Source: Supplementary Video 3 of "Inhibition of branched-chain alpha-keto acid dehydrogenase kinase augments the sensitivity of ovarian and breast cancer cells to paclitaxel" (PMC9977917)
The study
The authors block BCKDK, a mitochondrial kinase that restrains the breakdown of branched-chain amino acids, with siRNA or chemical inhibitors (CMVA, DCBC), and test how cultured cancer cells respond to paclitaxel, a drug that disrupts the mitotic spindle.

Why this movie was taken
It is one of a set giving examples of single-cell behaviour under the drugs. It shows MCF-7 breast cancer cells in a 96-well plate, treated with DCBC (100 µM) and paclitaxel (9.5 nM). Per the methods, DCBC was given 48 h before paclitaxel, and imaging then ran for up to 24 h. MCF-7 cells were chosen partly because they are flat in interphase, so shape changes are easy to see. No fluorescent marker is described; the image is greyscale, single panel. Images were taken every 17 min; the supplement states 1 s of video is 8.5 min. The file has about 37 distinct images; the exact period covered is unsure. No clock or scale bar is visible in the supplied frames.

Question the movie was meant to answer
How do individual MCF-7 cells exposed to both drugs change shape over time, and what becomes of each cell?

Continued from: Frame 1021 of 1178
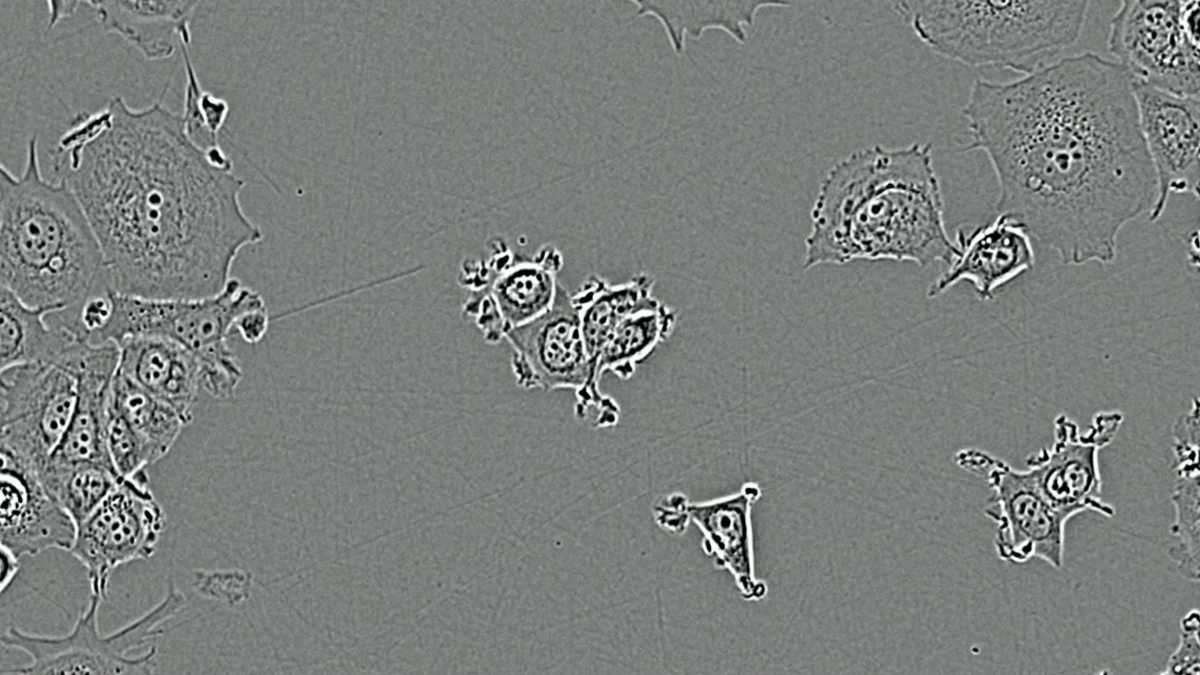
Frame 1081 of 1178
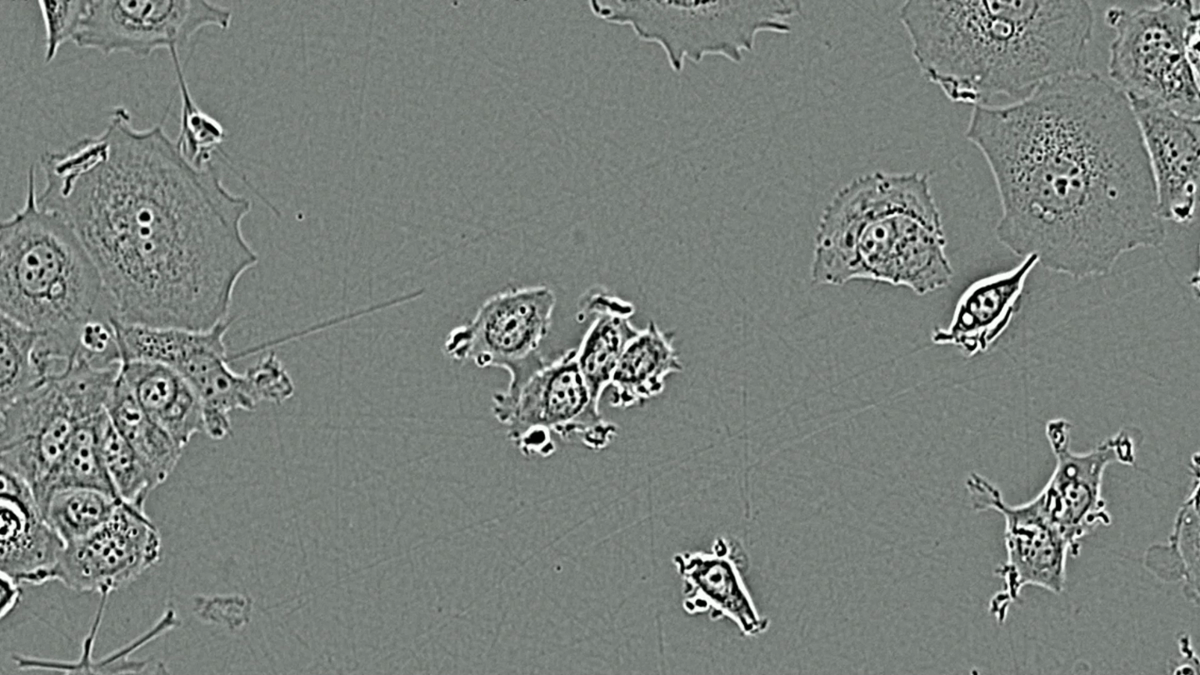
The arrowed cells' four daughters are loosening their cluster rather than tightening it, so the compaction I described was temporary. The outermost left daughter has relaxed from a taut polygon into a thin, flat cell. It has resorbed most of its knobbly lobes, presumably as contractility fell and adhesions spread, and keeps only a slender curved link to its sister. Flattening exposes its nucleus as a single oval with several nucleolus-like spots, which argues against gross fragmentation, though not against small chromosome errors. The right pair are now two clearly separate nucleated cells, still touching and edged with ruffles.

The spindle-shaped cell has let go of its flat neighbour and become a smooth, bright-rimmed lens reaching toward the large spread cell. An earlier lens-shaped cell went on to mitosis, but this one still shows nucleolus-like spots, so contraction or migration is as likely.

The lone cell has withdrawn its fanned process and shortened, still in interphase. I see no clear new mitosis or death.

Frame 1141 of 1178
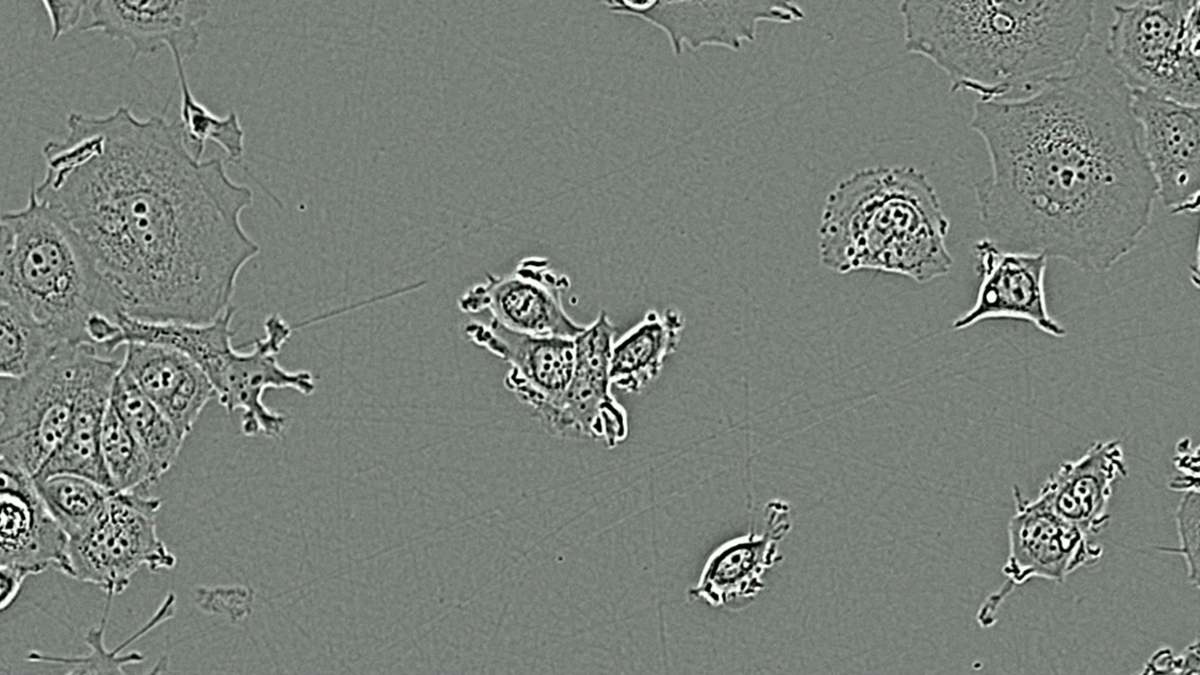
The cells are still reshaping in interphase, and the lens-shaped cell beside the large spread one has settled its identity: it has opened into a four-cornered, concave-sided cell with a visible nucleus. It was contracting or migrating, not entering mitosis. Tension between adhesions at its corners probably draws its edges inward.

The arrowed cells' four daughters have drawn together again. The outermost left one has thickened, ruffled its margin and broadened its contact with its group, while one of the right pair has flattened into a thin sheet ending in a thick fold. Nucleoli show in at least three, and none is shrinking.

The first daughters have flattened side by side, each with its own nucleus, one trailing a narrow process. The lone cell has arched a smooth edge and ruffled the opposite side. The beaded cell and its flat neighbour now share one granular outline, with a smaller, spotted, ringed nucleus inside it, so overlap, entry of one cell into the other or stress all remain possible.

At 5.4 h, with the movie nearly over, all five divisions followed have yielded two cells, with no lasting arrest or clear death among them. One bright-rimmed round body cut off by the left edge has persisted since the second image, so an arrested or dead cell there cannot be excluded. Small chromosome errors and later fates remain unknown.

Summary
MCF-7 cells lie flat in interphase, anchored by adhesions and crawling with actin-driven protrusions. To divide, they round up, align chromosomes on a spindle, split and respread. The movie holds 20 images, each shown for 60 frames. At 17 min apart they span about 5.4 h.

Five cells divided despite both drugs. The lower-right cell rounded by frame 61 (17 min), had split by 181 (51 min) and respread by 301 (1.4 h). A left-island cell had lost its nucleoli by 301. It and the left cell of the central pair were round at 361 (1.7 h); two bodies appeared by 481 (2.3 h) and 541 (2.6 h) respectively. The right central cell, round at 421 (2.0 h), held a probable metaphase plate at 541–601 and had divided by 661 (3.1 h). A second left-island cell looked prophase-like at 721 (3.4 h), showed a plate at 781–841 and had divided by 901 (4.3 h).

By 1141 (5.4 h) the daughters were flat or ruffled. Apparent mergers between them proved temporary. Other cells kept protruding and retracting in interphase.

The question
The movie answers this partly. Cells moved between flat, contracted and rounded shapes, and all five followed mitoses gave two cells (frames 181, 481, 541, 661 and 901). Frames 301, 841, 1021 and 1141 show daughters reattached or reattaching, with nuclei where visible. I saw no lasting arrest, slippage without division, or clear death among them. In the companion movie with paclitaxel alone, one central cell stayed round and undivided for at least about 4 h. These are chosen examples, so they give no rates and cannot show what DCBC did.

Three edge cells limit the answer. A bright-rimmed round body at the left edge persisted from 61 to 1141 and could be arrested or dead. Another left-edge cell flattened between 61 and 121. A bottom-edge cell seemed to round at 601. All are cut off by the field. Many others stayed in interphase.

Rounding is a good sign of mitosis here only when a plate or furrow follows, since interphase cells also contracted. Unlabelled images cannot show small chromosome errors, and the movie ends soon after division.

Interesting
1. The beaded cell and its flat neighbour may have overlapped at frame 1, looked separate at 61–361 and overlapped again by 481. From 601 a nucleated outline lay within the neighbour's margin. This could be overlap or cell-in-cell invasion (entosis). MCF-7 cells do this mainly when deprived of matrix (PMC12524069), and these are attached, so overlap is more likely. My confidence is low. Membrane labels of two colours, confocal sections and a ROCK inhibitor would test it.

2. The central cells rounded one image apart, yet rounding to division took about 51 min (34 to 68) and 68 min (51 to 85), against about 34 min (17 to 51) for the lower-right and first left-island cells. Untreated MCF-7 cells average 35 min (PMC6274318), so these divisions were near normal to about twice as long. Shared ancestry could explain the timing, and uneven chromosome attachment the modest delay; both are guesses. Lineage tracking with H2B and tubulin reporters, every 2 min with controls, would test this.

3. The upper daughter of the first left-island division carried a small outlined body beside its nucleus from 721 to 1141. It could be a micronucleus, a sign of missegregation, or a vacuole. My confidence is low. DNA and lamin labels would decide.

4. Very large, thin cells in the left and right groups stayed flat and undivided throughout. They could be polyploid, senescent or just well spread. DNA content, EdU uptake and p21 staining would distinguish these.

